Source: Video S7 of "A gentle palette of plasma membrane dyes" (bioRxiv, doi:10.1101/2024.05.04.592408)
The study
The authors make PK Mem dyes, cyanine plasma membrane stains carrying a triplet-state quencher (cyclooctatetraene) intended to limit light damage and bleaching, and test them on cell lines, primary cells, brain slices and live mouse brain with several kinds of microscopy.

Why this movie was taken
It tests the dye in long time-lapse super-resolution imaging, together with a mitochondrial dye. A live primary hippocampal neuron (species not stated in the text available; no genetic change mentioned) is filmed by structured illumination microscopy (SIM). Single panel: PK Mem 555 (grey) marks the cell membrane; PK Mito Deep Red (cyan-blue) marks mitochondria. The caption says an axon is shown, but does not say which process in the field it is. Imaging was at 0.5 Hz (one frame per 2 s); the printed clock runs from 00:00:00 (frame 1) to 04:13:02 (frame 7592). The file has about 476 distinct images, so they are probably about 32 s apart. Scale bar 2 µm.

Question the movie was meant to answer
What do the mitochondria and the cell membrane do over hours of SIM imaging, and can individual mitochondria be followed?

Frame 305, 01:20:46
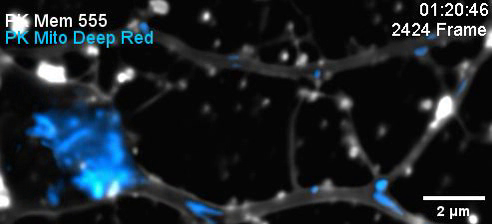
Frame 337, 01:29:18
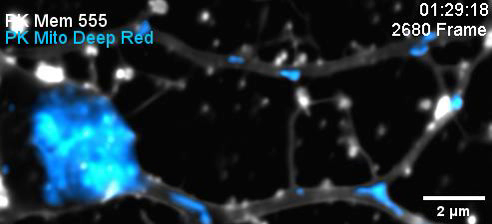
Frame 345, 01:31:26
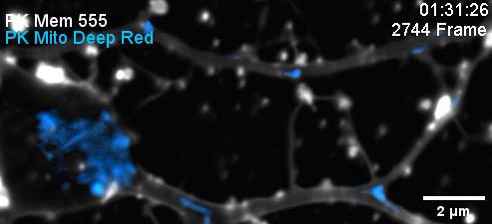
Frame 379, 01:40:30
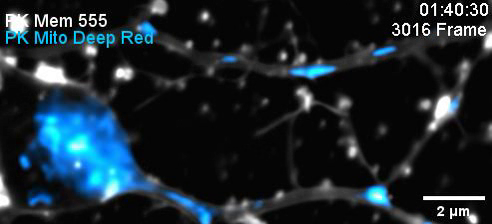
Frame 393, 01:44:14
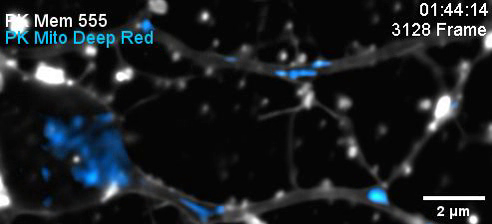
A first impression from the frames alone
One neurite's mitochondria brighten and persist while somatic mitochondria fade to nothing. Seen: the mid-upper mitochondrion is a small faint spot until about 01:20. It is long and very bright by 01:40:30, before the traveller docks with it, and stays bright to 04:13:02. Somatic refills weaken and are almost gone by 03:14:54, and the fork mitochondrion dwindles. Uniform bleaching does not predict gain in one place and loss in another. Inference: slow tilt or drift could bring the upper neurite into focus and take the soma out. Alternatively, dye leaves depolarising somatic mitochondria and is taken up by better-polarised ones, or the upper neurite belongs to a healthier cell. The notes record the uneven loss but not that the survivor brightened during it.

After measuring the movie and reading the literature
Mitochondria join into one spot that outlasts others
In one filmed neuron, the mitochondrial spot that brightened and survived grew in steps as three other mitochondria ran into it, while signal vanished from six of eight places followed; joining explains much but not all of the brightening, and the cause of the loss is untested.

First, the limits. This is one neuron in one movie, with unknown display scaling, no z-stack, no potential-independent label and no second neuron to compare. Why signal was lost is untested. One test I could run, whether joined mitochondria simply add up, came out against the simplest reading.

The first reader saw a mitochondrion in the upper neurite brighten and last while those of the cell body faded. The unequal loss is real: of eight regions with signal at 101-119 min, six end at or near zero and two persist. The fork outshines the small left spot in every frame to 159 min and in none from 192 min. Whole-frame flicker exists, in the mitochondrial channel only, but cannot reverse that order. Persistence is less clean than it looks: from its brightest stretch the left spot falls to about a third, then holds.

The brightening is stepwise. A faint resident spot is joined by one mitochondrion at about 01:28, a second at 01:33 and the noted traveller after 01:42. All three dockings bring a rise against the fork; two windows without docking do not. Afterwards growth nearly stops. The reader was right that it was bright before the traveller docked, but two earlier arrivals were missed. Yet the first merged body reads about 1.6 times its parts, even after allowing for a black-level cut, and neighbours in that neurite also rose against the fork. Accretion is my main explanation, not the only one. The neurite also began bright and faded within 8 min, unexplained.

Field-wide tilt is unlikely: 40 membrane puncta keep similar widths everywhere, and membrane at soma and fork brightens as their mitochondria vanish. Mitochondria leaving the thin optical section inside the soma remains possible. A healthier parent cell is weakened because an object at the far left of apparently the same neurite faded.

No moving mitochondrion is seen in transit after 101-102 min. I considered this a warning of later loss, but soma signal had already declined and dipped before then. I infer falling potential plus bleaching under light stress; the dye depends on potential, and neuron soma is less polarised than terminals (the nearest known work).

The paper reports transport and pauses; Fig. 6B shows neither the upper neurite nor late times. Docking and fusion onto stationary mitochondria are known. What is left as new is one time course.

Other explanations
1. Slow tilt or focus drift across the field (reader's first): about 0.08. Against: 40 membrane puncta give similar widths in all three zones and sharpen slightly together from 107 to 240 min (2.63 to 2.44, 2.56 to 2.41, 2.51 to 2.39 px); fork and soma membrane brighten while their mitochondria vanish. Limits: puncta report the coverslip plane in the membrane channel, the width measure has a small range, and a few individual puncta changed more (e.g. 2.18 to 1.70).
2. Mitochondria leaving the thin optical section locally, without depolarising: about 0.25 for the soma, where only a basal patch is seen; poorer for the thin fork. The early fade of this same neurite (first 8 min) shows that unexplained in-place fading and return can happen.
3. Frame gain or display scaling: causes common flicker (r 0.45-0.84 among mitochondrial regions at about 59-128 min; about zero with membrane), so absolute persistence is uncertain; it cannot reverse order between regions.
4. Dye released by failing mitochondria and taken up by the survivor: about 0.1. The main rise came while soma was bright, and the left spot fell rather than rose. The unexplained 1.6-fold excess keeps it alive.
5. Upper neurite is a healthier cell: about 0.15. 1 of 3 objects in what appears to be that neurite (far left) also faded; parentage cannot be traced.
6. Survivor is a compact non-functional body holding dye: about 0.15, no marker.

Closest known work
Nearest: PMC12700901 (opened, passages; 2025, same dye). Lifetime imaging shows potential-dependent uptake and lower potential in neuron soma than in terminals (n = 6 cells). Same dye and direction; differs in being lifetime, not intensity loss over hours. Left as new: a 4 h time course in one cell with an accreting cluster that outlasts 6 of 8 regions.
PMC8161535 (opened, passages): introduces the dye; uncoupler lowers signal; light damage limits long imaging. Not neurons.
PMC3368829 (opened, passages): moving mitochondria fuse with stationary ones in motor-neuron neurites. Same event type; fusion not proven here.
PMC4705540 (search result only, not opened): fusion and fission of stationary and moving axonal mitochondria.

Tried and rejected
Pure addition as the full account of brightening: failed. Traffic arrest as a warning before signal loss: dropped, since soma signal had already declined and dimming hides movers. Blue-minus-red signal: saturates. Strict per-frame autoscaling: clipped pixels outside text range from 0 to over 400. Duplicate frames: none. Gradient sharpness and process width as tilt measures: confounded by membrane texture and thinning. First saturated-pixel count included caption text; redone. Upper-gap transit zone: late occupancy is the cluster drifting in. Video S4 colour separation.

